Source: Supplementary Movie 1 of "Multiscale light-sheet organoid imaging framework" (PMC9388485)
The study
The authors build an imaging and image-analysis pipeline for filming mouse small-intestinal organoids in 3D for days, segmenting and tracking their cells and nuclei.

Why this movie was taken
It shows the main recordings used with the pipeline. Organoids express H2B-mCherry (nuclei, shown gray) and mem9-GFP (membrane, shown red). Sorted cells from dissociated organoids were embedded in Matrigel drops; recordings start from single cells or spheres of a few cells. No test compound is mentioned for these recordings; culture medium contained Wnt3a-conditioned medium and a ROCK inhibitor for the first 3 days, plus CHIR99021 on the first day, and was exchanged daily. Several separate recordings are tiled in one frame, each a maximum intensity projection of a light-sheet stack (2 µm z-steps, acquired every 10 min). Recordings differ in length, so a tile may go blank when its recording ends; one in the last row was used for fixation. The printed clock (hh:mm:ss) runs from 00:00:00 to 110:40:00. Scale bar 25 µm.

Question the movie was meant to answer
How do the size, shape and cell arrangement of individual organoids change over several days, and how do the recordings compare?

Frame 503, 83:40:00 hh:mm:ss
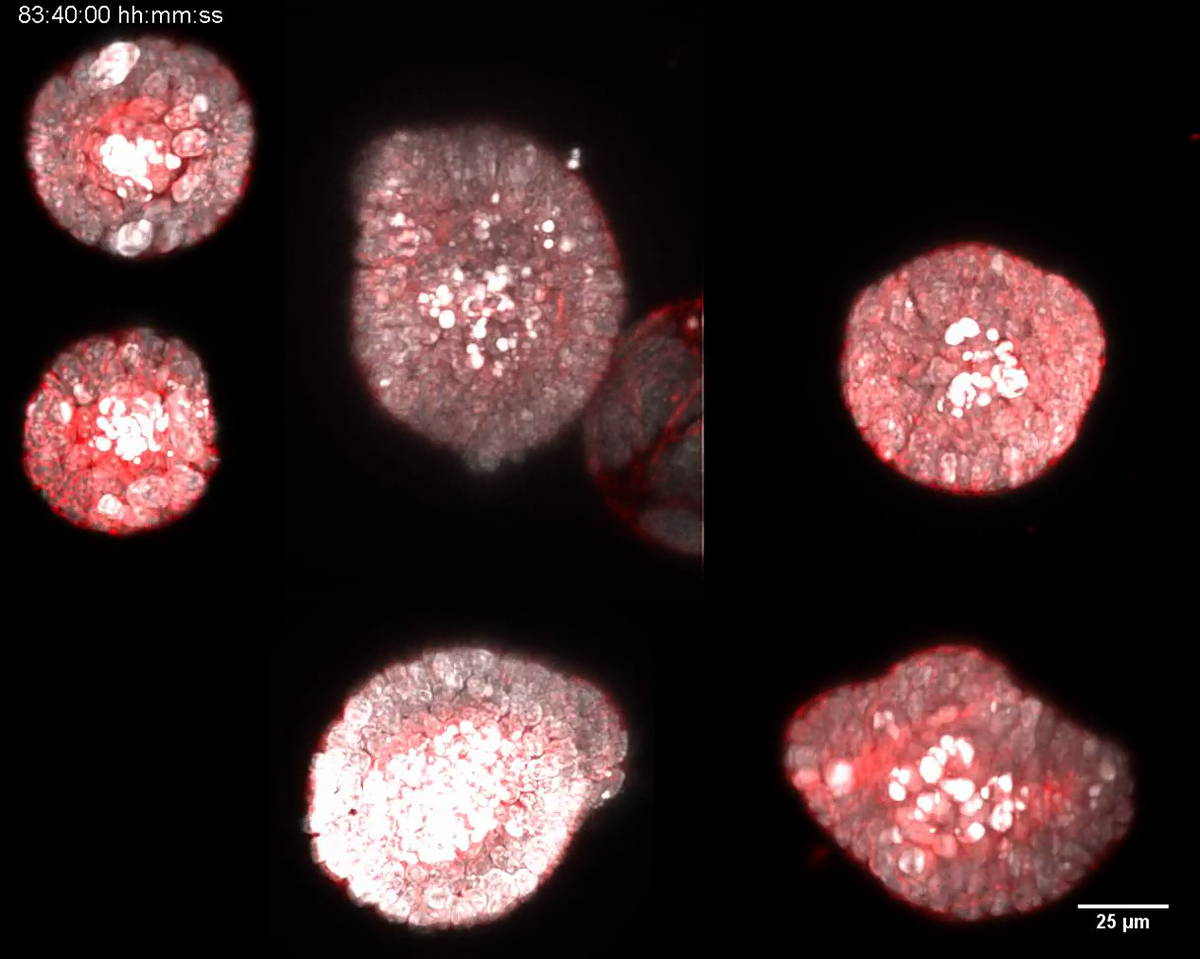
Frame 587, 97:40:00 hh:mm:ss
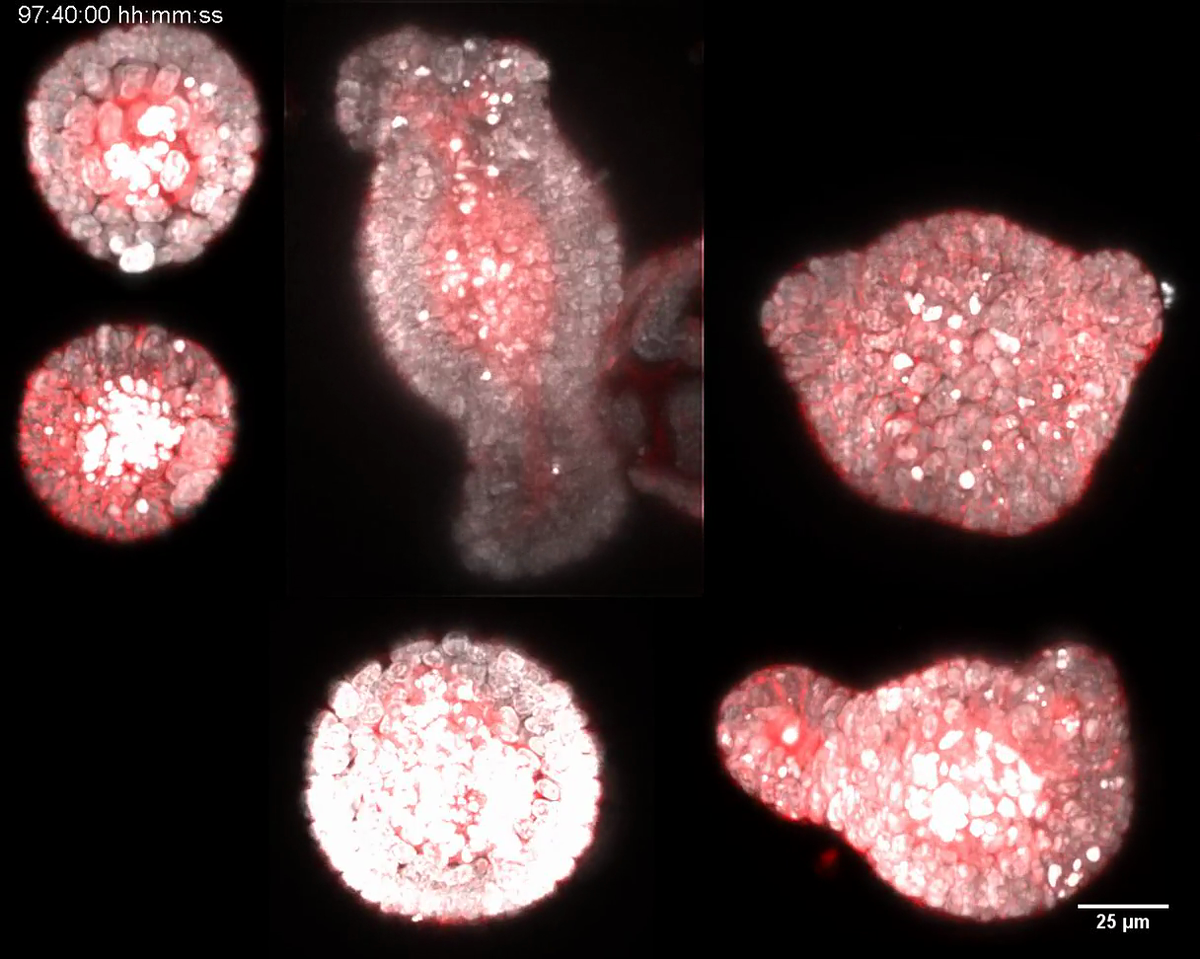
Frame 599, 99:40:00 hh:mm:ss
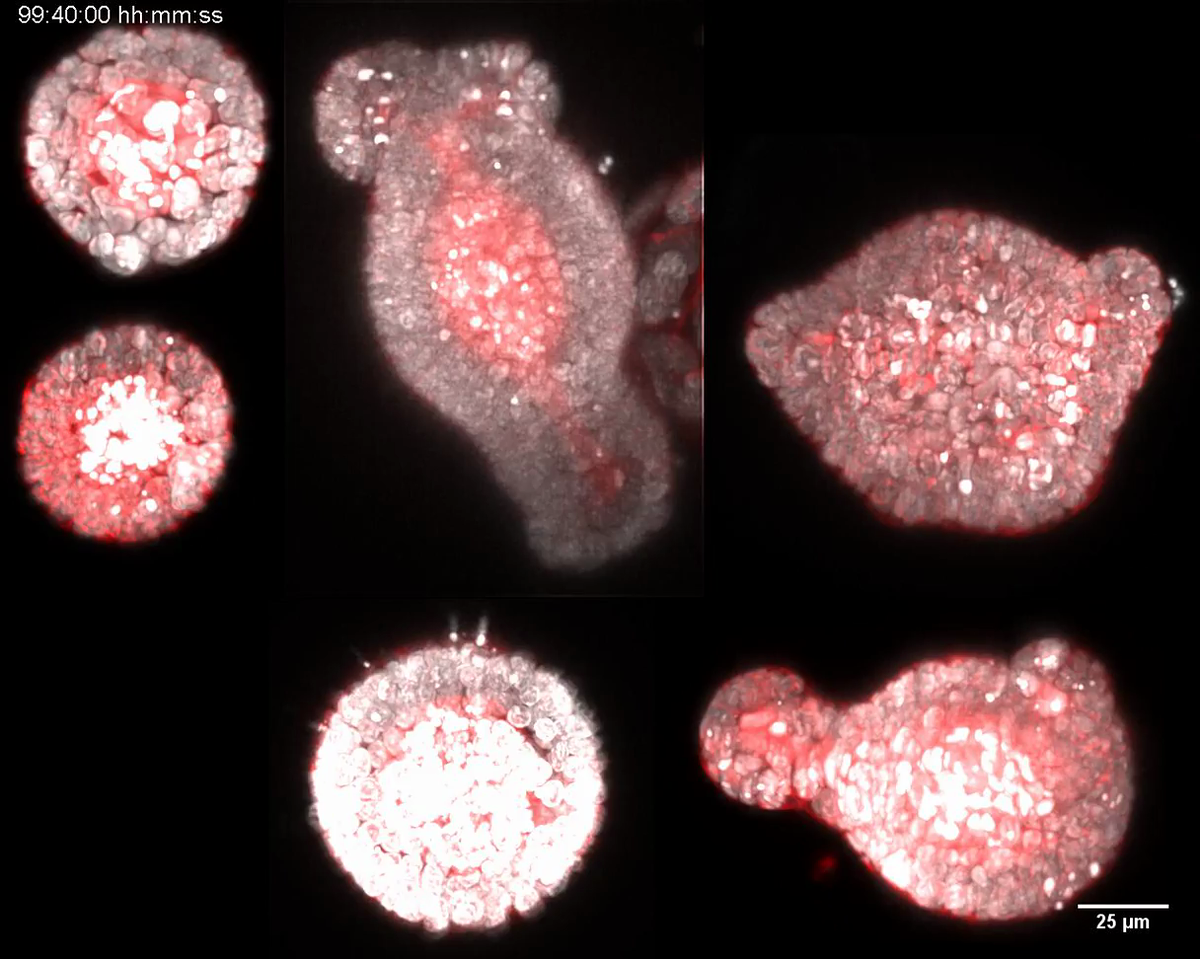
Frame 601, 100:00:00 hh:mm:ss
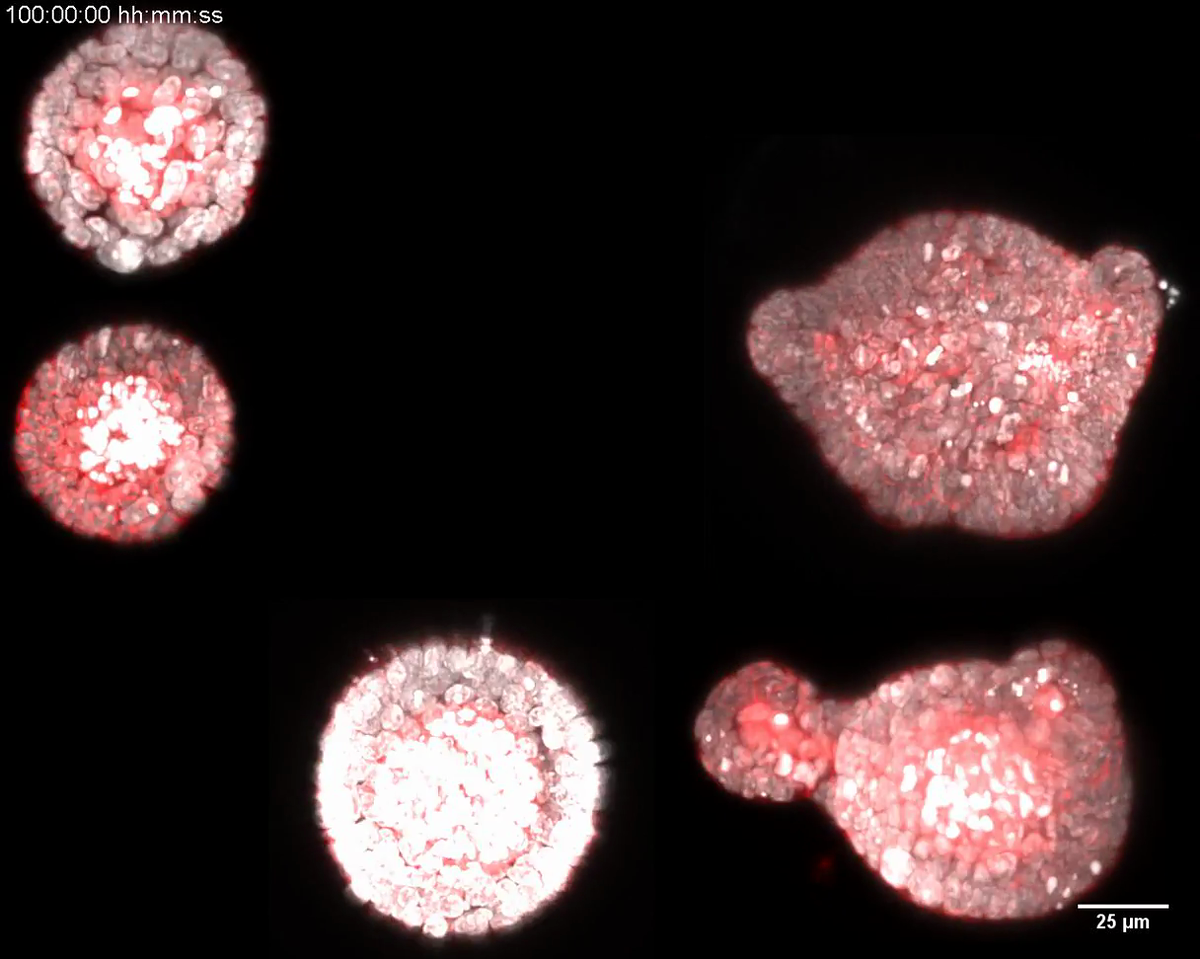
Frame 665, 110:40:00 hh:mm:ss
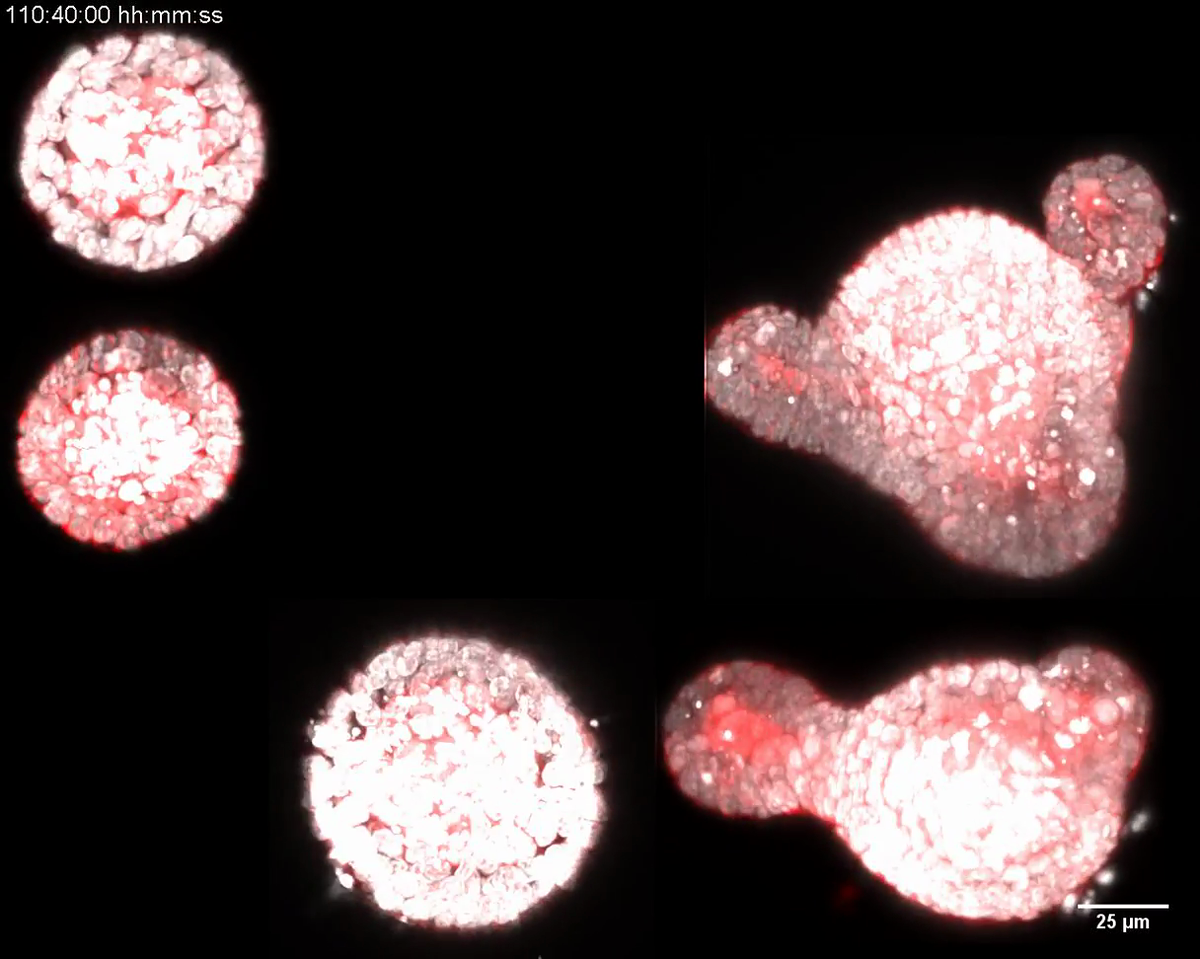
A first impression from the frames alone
H2B rises steeply in the body while buds stay dim, with an abrupt step near 108 h. Seen: the right clone's upper body roughly doubles in H2B signal while its side buds stay dim and its lower lobe rises little; part of the rise occurs within about 80 minutes and then partly reverses. Inference: arrested villus-like cells may accumulate H2B, but a step this fast needs another component such as lumen shrinkage, tissue compaction or tilt. Both enterocysts also brighten late, as expected if they resemble villus-like tissue.

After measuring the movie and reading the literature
Organoid bodies brighten; sudden jump probably imaging
In two of four budding gut organoids, nuclei in the villus-like body slowly became about twice as bright in a histone tag as nuclei in the crypt-like buds, while the one sudden jump near 108 h also appeared in two of the three neighbouring regions and is probably mostly a change in imaging brightness.

What could not be tested comes first. The movie is a projection with clipped display values, so nuclear volume, total histone signal per nucleus, division history and lumen volume were not measured. Causes below are inference.

The lead said that in maturing gut organoids the histone tag (H2B-mCherry) climbs in the villus-like body while crypt-like buds stay dim, with an abrupt step near 108 h.

The slow part is seen in 2 of 4 budding organoids. In the right one the upper body doubled, 117 to 237 grey levels between frames 601 and 665; the right bud went from 111 to 116, the left bud from 104 to 126, and the lower lobe fell. The body-to-bud ratio rose from 1.09 to 1.96. In the lower-right one, measured on rims that avoid lumen debris, the ratio rose from about 1 at frame 551 to about 2.5, with saturation in the body. Both enterocysts, which lack crypts, brightened gradually.

Other measurements go against a general rule. In the top organoid the body dimmed, 107 to 88, one bud stayed near 60, and the other ended brighter than the body. The fourth was too saturated. Movie 4, a single plane at 83-86 h, shows bud nuclei brighter than body nuclei; this may simply precede the divergence.

The step is one event in one organoid. From frame 645 to 655 the body rose 37%, the left bud 42% and the right bud 16%, then all three fell. The body-to-bud ratio shows no exceptional jump, and other tiles do not share it. Membrane signal also rose in the buds, though it peaked slightly later. The lower lobe barely moved, so the change was not a uniform gain. An uneven change of illumination or clarity is most likely. The authors report sudden signal gains at medium exchange, but no exchange is documented at this time.

For the slow divergence, the best explanation is that body cells have stopped dividing and accumulate tagged histone while bud cells dilute it, at a little under even odds. State-dependent reporter expression, smaller nuclei and imaging depth remain open.

The source paper already displays the contrast: Fig. 1e at 111 h has bright body nuclei and dim bud nuclei, in section and in a rendering labelled crypt and villus. The passages read do not discuss it. A related organoid paper notes uneven H2B-mCherry between cells. What is left as new is a time course in two organoids, a modest addition.

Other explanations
Slow divergence: (a) state-dependent transgene expression or protein stability, about 20%; same evidence for, nothing separates it. (b) Concentration only (smaller or more compact body nuclei), about 13%; untested, needs nuclear volume. (c) Optics (depth, shadow, overlapping layers), about 22%; for: uneven gain, the top clone's two buds differ; against: side buds flank the body at similar image height, rim bands and the Fig. 1e section still show the contrast. 
Step: (d) lumen shrinkage, compaction or tilt, about 15%; projected area grows steadily through it, 114,053 px at 645 to 119,447 at 655, against shrinkage, but lumen volume and tilt in depth were not measured. (e) Fast synthesis, under 5%; opposed by bud co-variation and partial reversal. (f) Movie-wide rescaling, under 5%; tile steps are uncorrelated.

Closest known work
Nearest: PMC9388485 (source, opened): Fig. 1e already displays the crypt-villus H2B contrast at the end; left as new is only the time course and size in 2 clones. PMC10438469 (passages opened): H2B-mCherry intensity is heterogeneous between cells of mouse intestinal organoids and helps match cells after fixation; not tied to crypt or villus in the passages read. PMC9708068 (passages opened): same reporter, proliferation arrest tracked; no H2B level analysis in the passages read. PMC12227204 (passages opened): histone H3.1 reporter falls on cell-cycle exit in plants; different histone and direction. PMC2377270 and PMC2408727 (search abstracts only): dilution of a fluorescent protein by division in bacteria; an H2B-GFP label-retention mouse in blood stem cells, whose title reports promiscuous transgene expression, a caution for reading H2B level as division history.

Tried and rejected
Movie-wide brightness change: rejected, tile steps uncorrelated. mem9 fall in the body: rejected as red-channel clipping. The 0.91 within-tile correlation of H2B and mem9 steps comes from fixed-pixel ratios over frames 401-665 and may partly reflect tissue movement; I no longer rest the step on it. Lower-right centre disc: saturated almost throughout, replaced by rim bands. Fixed discs on the lower-right rim were noisy: left body rim 151 -> 245, dipping to 83, bottom body 143 -> 224, bud 89 -> 105. Bottom tile: saturated.

